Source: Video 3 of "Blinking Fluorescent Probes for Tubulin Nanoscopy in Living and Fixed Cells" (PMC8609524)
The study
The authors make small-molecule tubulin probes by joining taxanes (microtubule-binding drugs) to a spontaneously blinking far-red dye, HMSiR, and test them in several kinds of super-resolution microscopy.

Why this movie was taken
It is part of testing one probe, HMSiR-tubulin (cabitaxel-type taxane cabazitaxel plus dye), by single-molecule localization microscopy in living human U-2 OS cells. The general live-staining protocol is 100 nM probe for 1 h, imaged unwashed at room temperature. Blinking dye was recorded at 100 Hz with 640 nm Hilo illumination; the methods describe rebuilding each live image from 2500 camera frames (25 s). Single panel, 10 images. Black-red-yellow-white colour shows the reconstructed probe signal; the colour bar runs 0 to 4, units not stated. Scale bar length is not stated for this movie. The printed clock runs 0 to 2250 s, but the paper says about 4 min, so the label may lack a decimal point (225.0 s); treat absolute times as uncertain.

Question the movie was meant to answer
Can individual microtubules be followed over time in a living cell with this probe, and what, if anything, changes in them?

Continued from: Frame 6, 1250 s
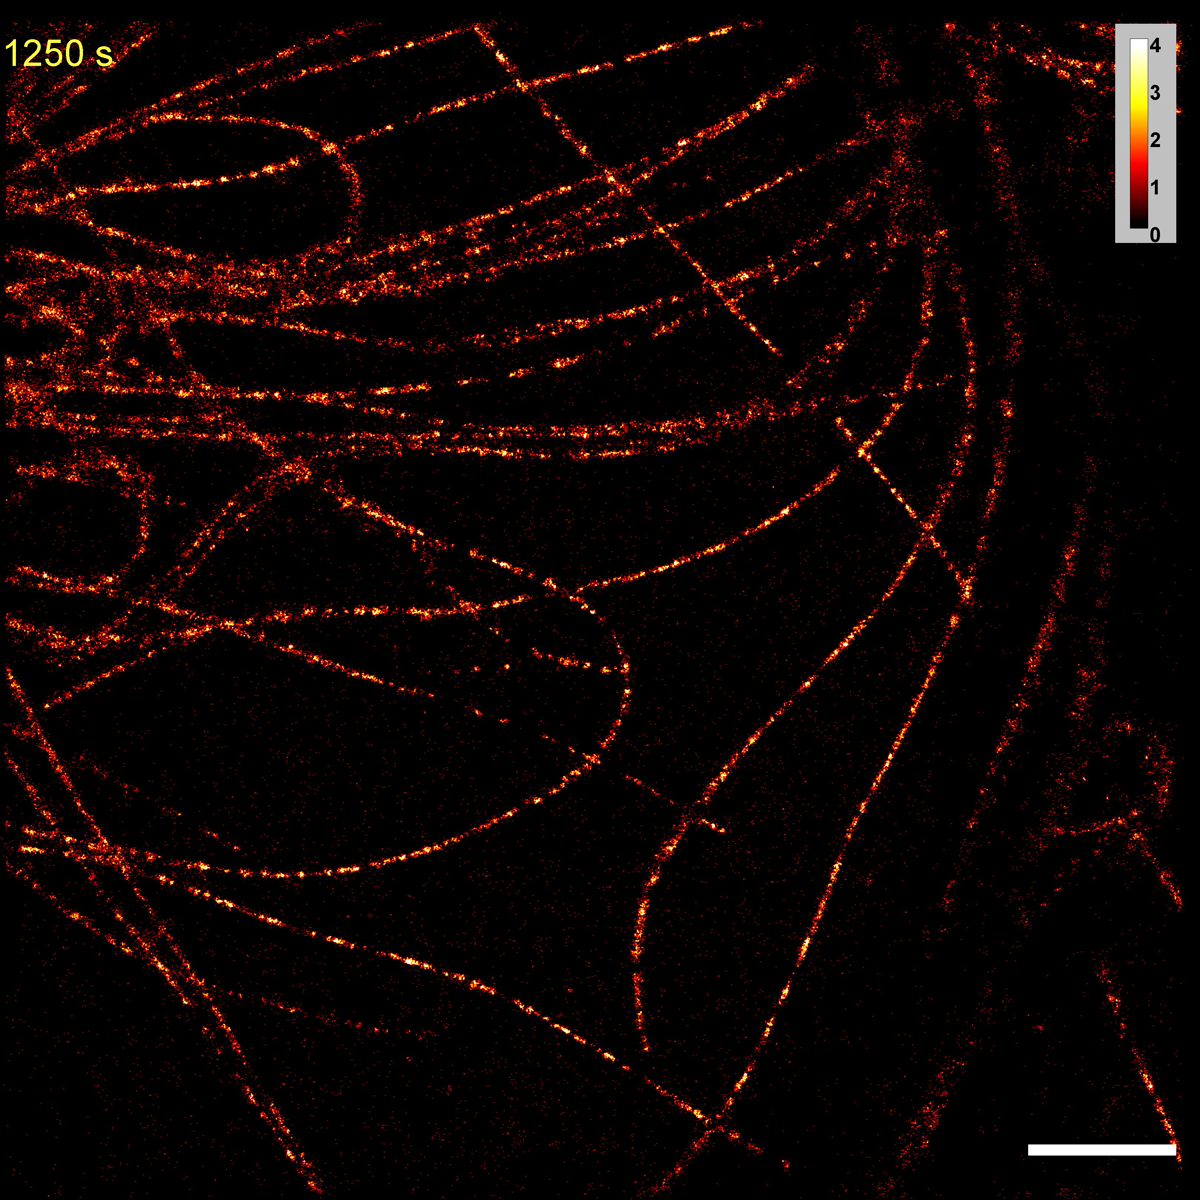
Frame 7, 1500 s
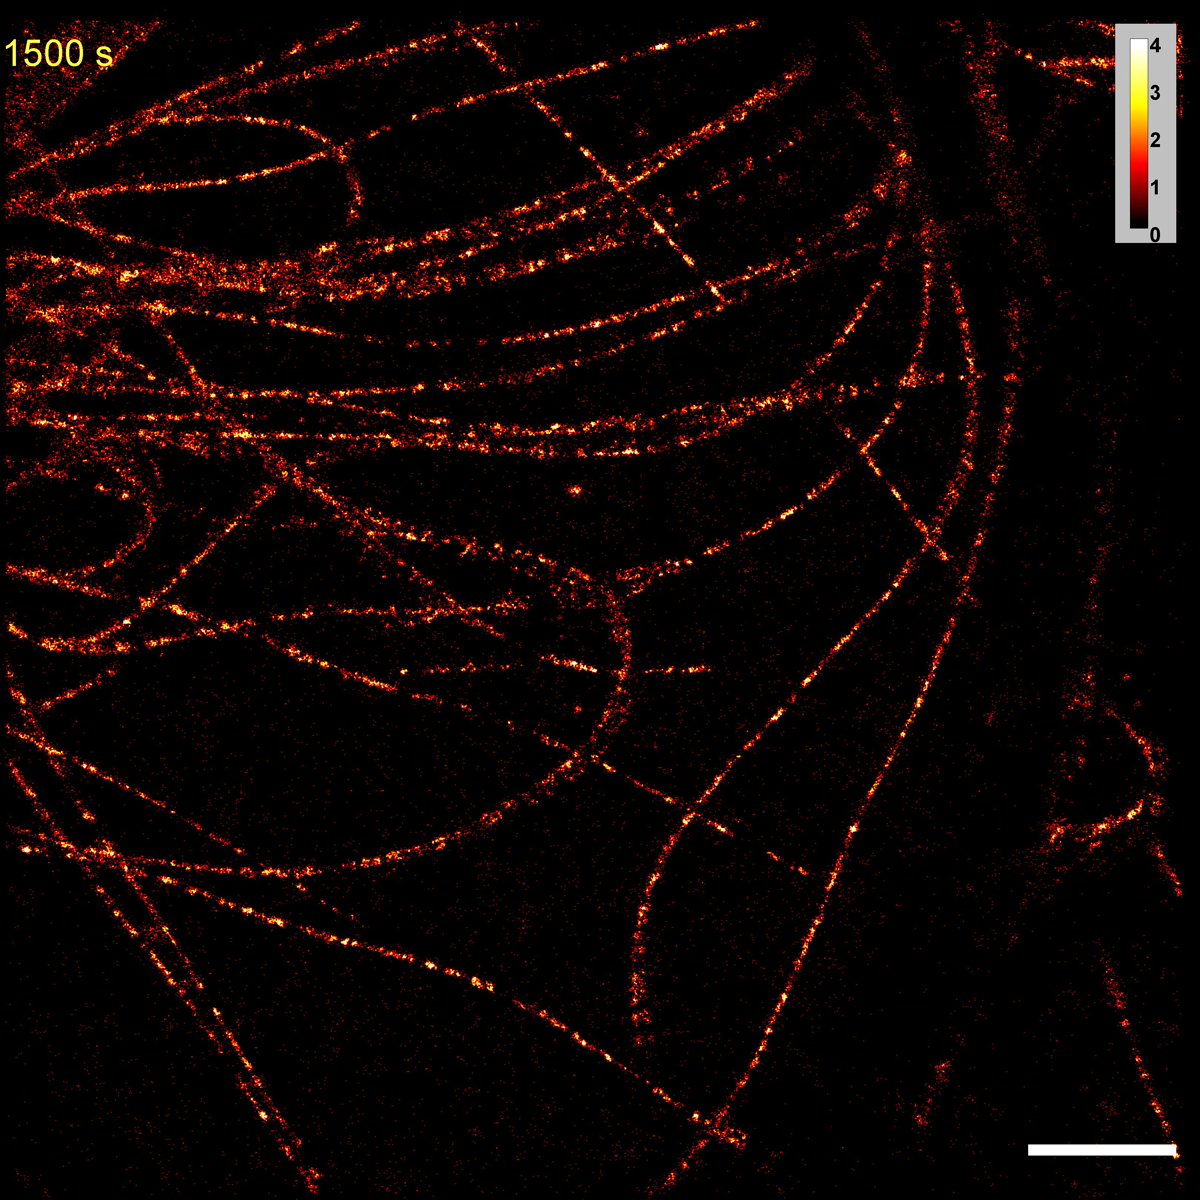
The microtubules now show the best evidence so far for both growth and shortening at ends. The thin diagonal inside the hairpin extends on the same straight course, by about 0.6 of a scale bar, well past the long filament it had just crossed. The filament that had reached the hairpin's bend now crosses it as a thin horizontal line, and the faint lower-left one passes the hairpin's lower arm. The extension from the central bundle also reaches farther among the right-hand curved filaments. Second advances in several filaments make growth or sliding likelier than refocusing alone, and suggest the taxane probe has not fully frozen the array. A further thin filament descends from the hairpin's upper arm.

The long straight filament's upper piece retreats again, by about half a scale bar, while the lower piece's facing end recedes only slightly. In U2OS cells, ends made by severing dynamic microtubules depolymerise quickly, and fresh minus ends are often stable [PMC9998657], so breakage followed by one-sided shrinkage is now the best reading. The lower piece's far tip also draws back.

The lower curved filament and nearly all of the far-right long filament are no longer detected, through depolymerisation or, for the far-right one, which had blurred, defocus. The doubled short diagonal becomes one line, favouring one mobile microtubule, while the hairpin's bend broadens and the wavy filament loses signal beside it, probably through local pulling.

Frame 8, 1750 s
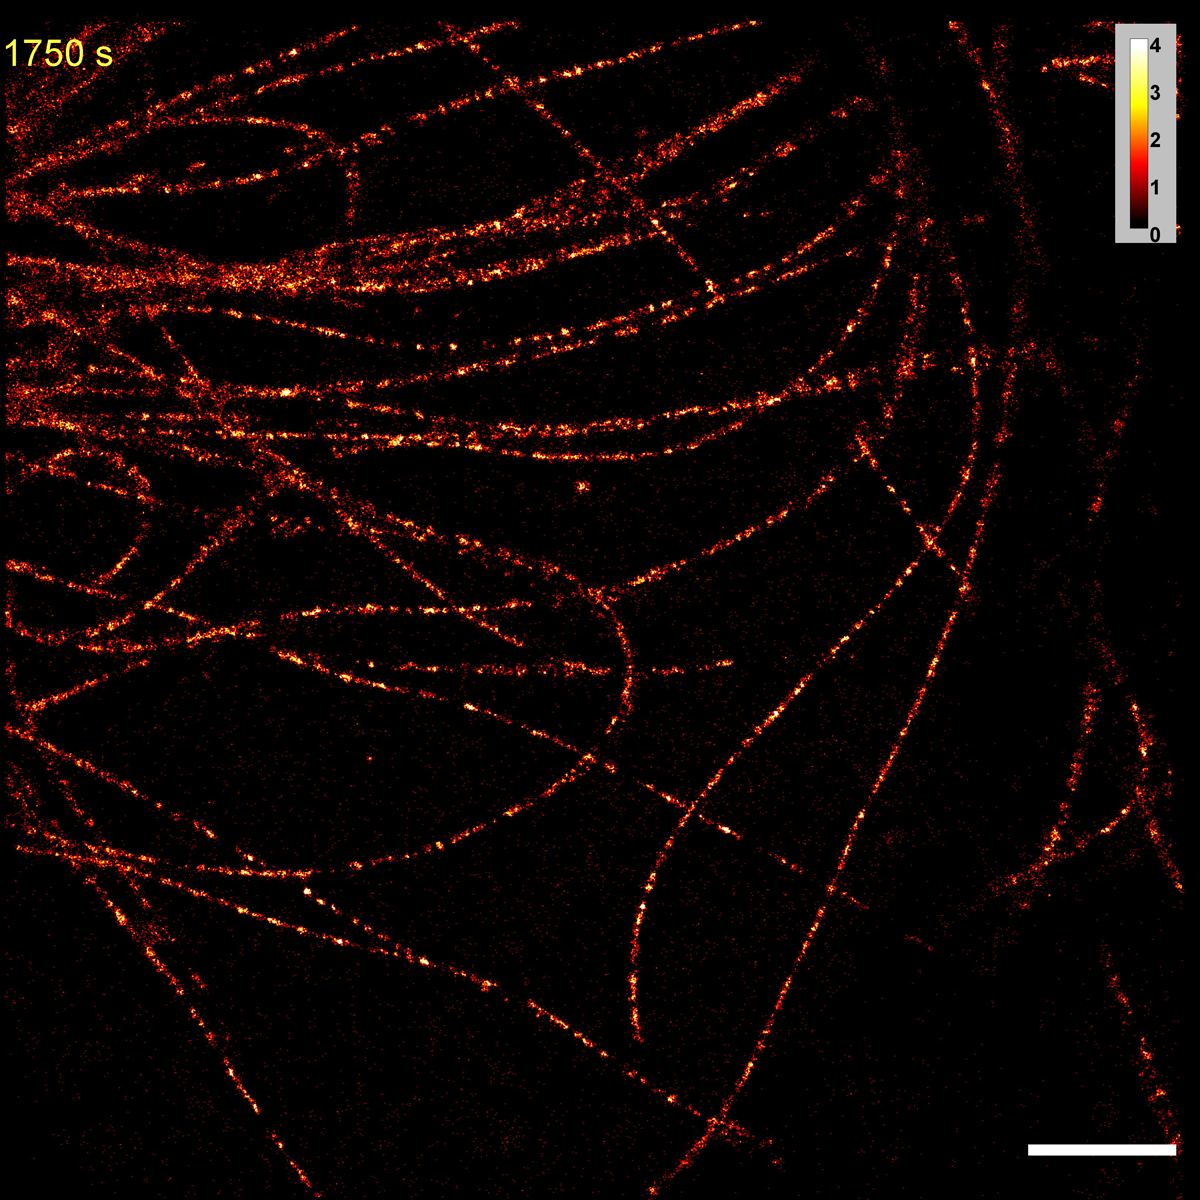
Plus-end growth is now the best explanation for several advancing microtubules, though sliding is still possible. The thin diagonal inside the hairpin advances for a third time in a row, crossing the outermost long filament still visible below the hairpin, and the stretches it added recently now give denser signal. That is expected if lattice built partway through the last window is now present, and available to the probe, for the whole of this one. The horizontal filament gains a little at its outer end, the lower-left one now runs on to the long diagonal below, and the central bundle's extension crosses all three right-hand curved filaments and bends beyond them. In MCF-7 cells, 150 nM paclitaxel slowed growth by only about 13% but roughly halved the time spent shortening [PMC4015978], so partial binding by this probe could likewise allow growth.

The broken-looking straight filament keeps its gap, and its upper piece stops retreating at the crossing with an upper filament. Its lower piece regains its far end, through rescue, sliding or refocusing.

The hairpin's bend narrows to one line as it settles. Near the right edge, a hooked shaft gives way to crossing tracks, and the paired lower-left filaments become mostly one, through bundling, loss or defocus.

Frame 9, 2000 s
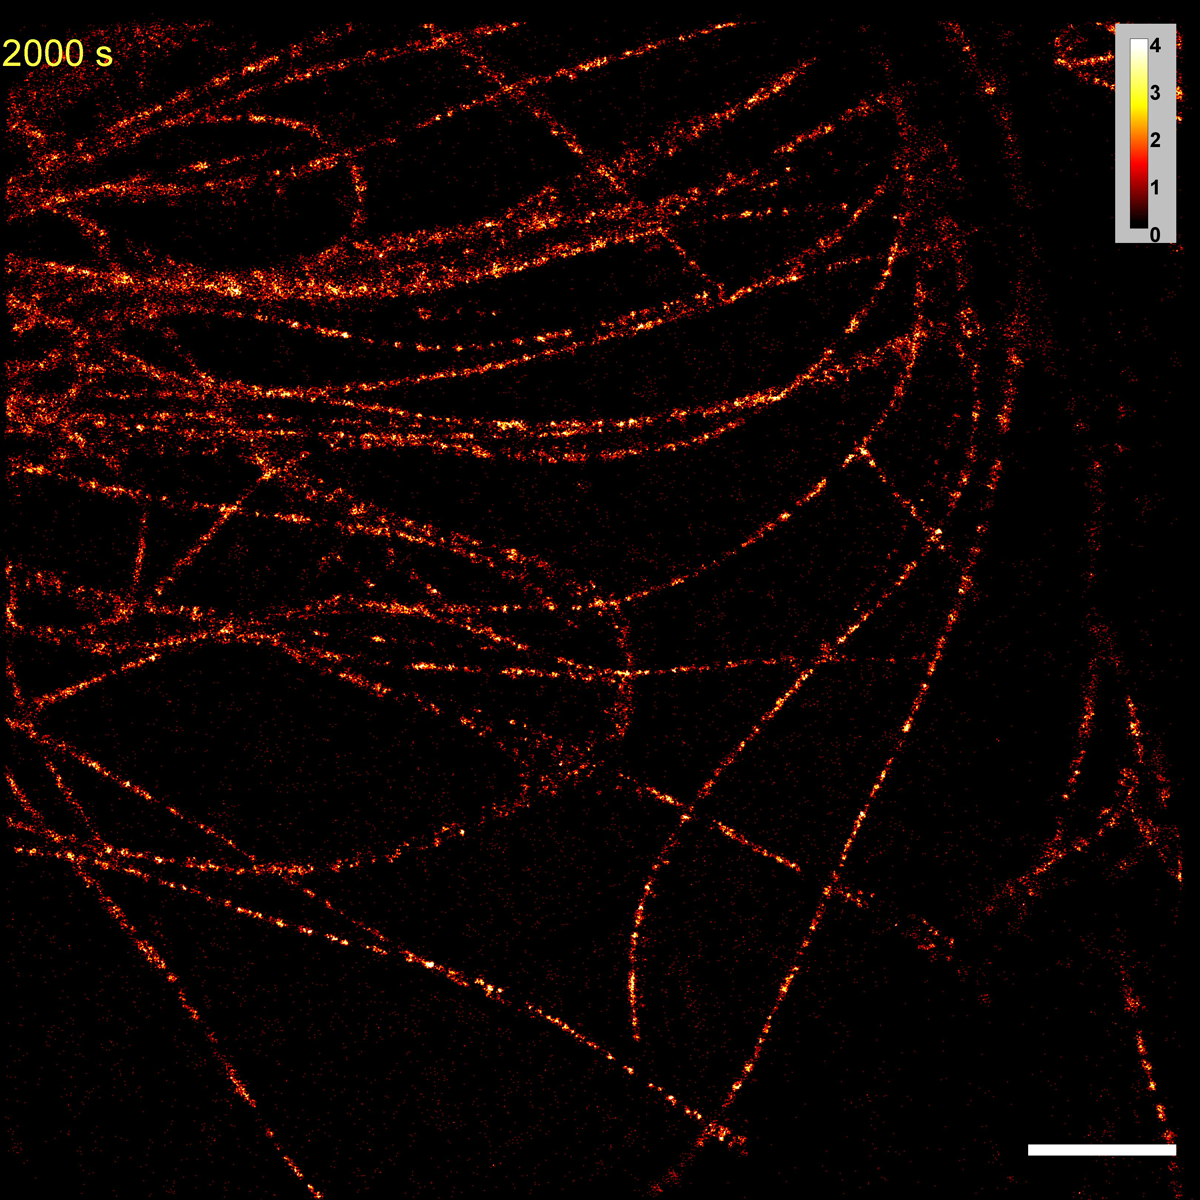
Growth and shortening now occur side by side, so the probe has not locked this array. The horizontal microtubule at the hairpin's bend makes its largest advance, more than a scale bar, crossing the inner long filament and reaching the outer one. The thin diagonal also adds faint signal ahead of its former end, a fourth advance. Plus-end polymerisation fits both best, though sliding or refocusing is possible. Meanwhile, the central bundle's extension no longer passes the right-hand curved filaments, ending near the innermost of them, and the broken-looking filament's lower piece again loses its far end; catastrophe and shrinkage could explain both, as could defocus.

Stored bending is probably being released on the left: the small loop is replaced by a short straight piece and a long, nearly straight track, although these may be different microtubules. The hairpin's lower bend and the diagonal's inner part blur together where they cross, while the diagonal's outer part stays sharp, suggesting a local pull or a crosslink transmitting force between them. The filament descending from the hairpin's upper arm breaks into scattered spots near the arm, having moved, shortened or left focus, while the short central diagonal that crosses toward it stays a clean line.

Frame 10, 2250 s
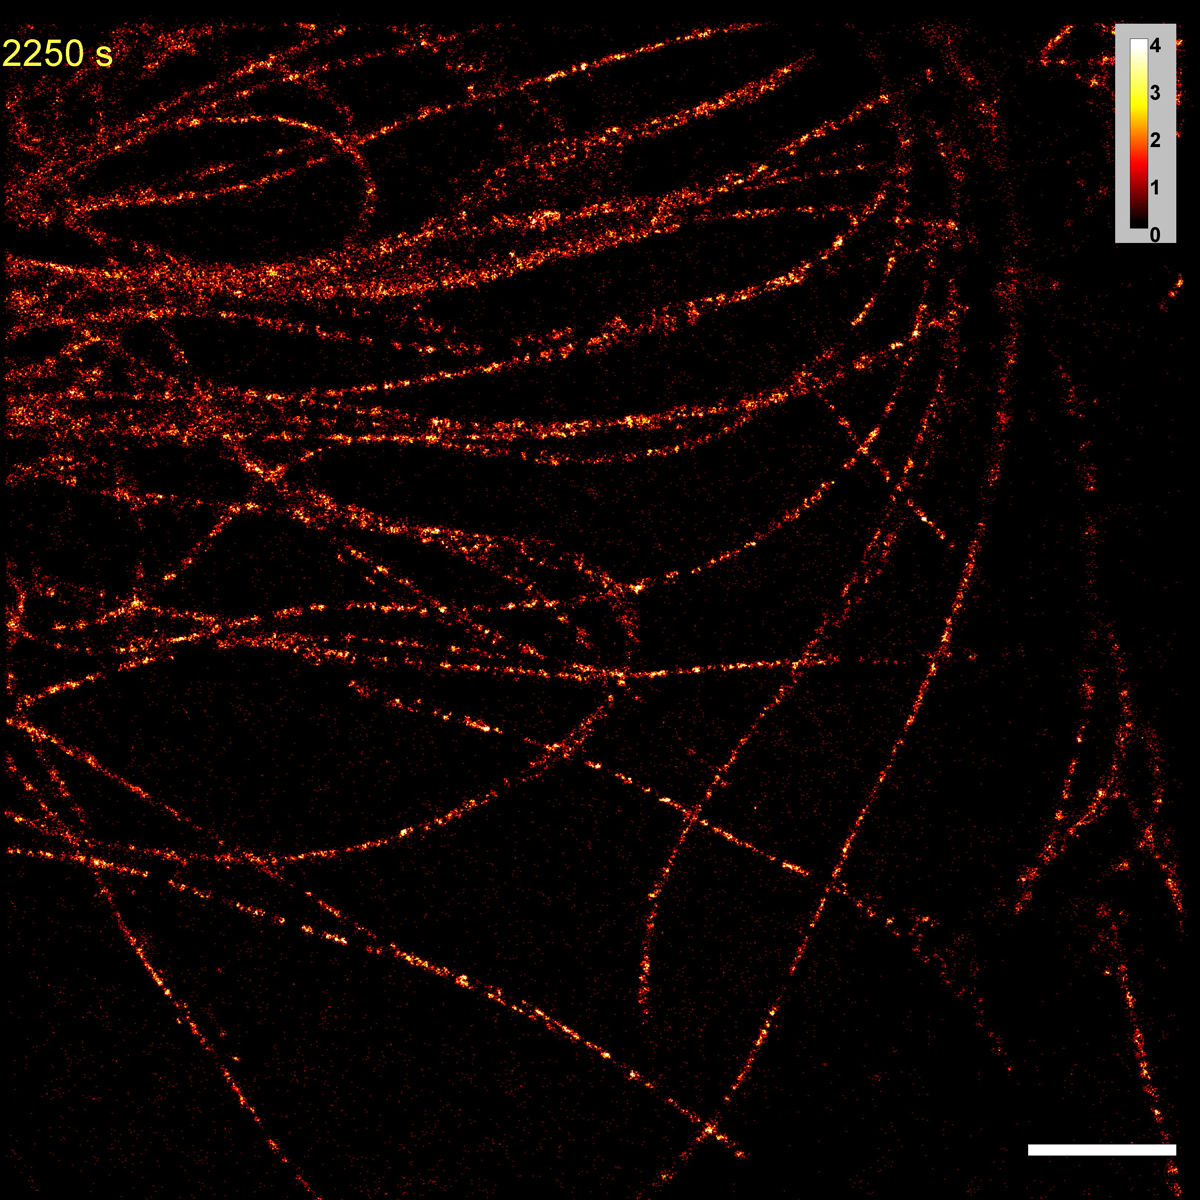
Microtubules are still being extended, moved and lost in the last interval. The thin diagonal makes a fifth advance, adding a faint, downward-curving stretch, and the horizontal one edges past the outermost long filament. Repeated gains along set courses still fit plus-end growth best, with sliding possible. The central bundle's extension regains a little, reaching the middle of the three right-hand curved filaments but not the outermost one it had crossed before, so its earlier retreat is only partly reversed, as after a rescue or a shift in focus.

The broken-looking filament's upper piece is mostly gone, the next step in a retreat that has run from the gap toward its upper end, although its last stretch also blurs. The lower piece moves back into the gap at one end while its far end withdraws, so it has probably slid along its own line, as a severed fragment pulled by motors could, rather than simply regrown.

The hairpin's lower bend and the diagonal's inner part separate into clean lines, consistent with a released pull or crosslink. The upper loop's kinked side rounds outward, probably by elastic relaxation.

Individual microtubules can thus be followed, and the probe has not frozen them, though without an unlabelled control partial damping cannot be judged.

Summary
A living U-2 OS cell holds its cytoplasm in a microtubule array: stiff tubulin tubes that lengthen and shorten at their ends while motors, crosslinkers and flow bend their shafts. HMSiR-tubulin's taxane part binds this lattice, and its blinking dye locates it, so the probe may damp what it reports.

Printed times may be tenfold too long. Many long microtubules persisted throughout. From 0 to 750 s they bent, shifted and relaxed in local, opposed ways, while thin microtubules around the large hairpin were lost from their outer ends. By 750 s a gap had opened in the long straight filament; its upper piece then retreated stepwise to 1500 s, paused, and was mostly gone by 2250 s.

From 1250 to 2250 s, new thin microtubules filled the same space. A diagonal advanced five times through the hairpin and past the outer filaments, a horizontal one crossed the hairpin's bend by 1500 s and both outer filaments by 2250 s, and a lower-left one advanced from 1250 to 1750 s. Plus-end growth fits best. Meanwhile the outer hairpin, the lower curved filament and the far-right long filament disappeared by 1500 s.

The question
Largely answered. Individual microtubules can be followed: the large hairpin and the straight filament it faces are recognisable throughout. Their shafts clearly bend and move, most visibly between 0 and 500 s.

Ends change too. The diagonal usually gained at least half a scale bar per interval, and nearly two in its first. If the bar is 2 μm, as in the companion live recording, and intervals are about 25 s, growth was roughly 2 to 9 μm/min, against 6.5 to 7.5 μm/min in MCF-7 cells with or without 150 nM paclitaxel [PMC4015978]; at the printed times it would be tenfold slower. Shortening is supported by the early thin filaments, the lower curved filament and the broken filament's upper piece. Persistent filaments lost about half their signal, probably through bleaching or sparser blinking, but a reference long filament kept its width, and signal inside the hairpin rose about 3.5-fold from 750 to 2250 s. General bleaching or focus drift therefore cannot explain the pattern, although local tilting can explain single cases. No tip was tracked continuously, and without an unlabelled control or reliable times, partial damping cannot be measured.

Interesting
1. Advancing ends cross several microtubules almost undeflected, while the lower end of the inner long filament stays nearly still until a slight late retreat. Neighbouring ends may be growing or paused, perhaps through different caps, polarity or taxane occupancy. Confidence is moderate; EB3 and CAMSAP2 imaging across probe doses would test this.

2. The straight filament appears to break: from 750 to 1500 s the gap's upper edge retreats by nearly one scale bar, while its lower edge moves little, and the lower piece later seems to slide. Fresh plus ends usually depolymerise after severing and minus ends are often stable [PMC9998657], so the plus end may have pointed toward the lower piece. Confidence is moderate for breakage and low for its cause. The outer hairpin fades from 1000 s and may also have broken, but it blurs first, so defocus fits. Polarity markers, 3D imaging, varied light dose and katanin or spastin depletion could separate these causes.

3. Upper filaments resolved separately at 500 s merge into a dense band by 1750 s and remain so at 2250 s; the band's signal rises while persistent filaments dim, so microtubules were probably added or gathered there. Crosslinkers may be bundling them. Taxane is a weaker candidate at 100 nM, since interphase bundling by paclitaxel usually needs micromolar doses [PMC4015978], although the probe may accumulate in cells. Confidence is low to moderate, because motion blur could merge them; dose series, PRC1 or MAP4 imaging and electron microscopy could test it.

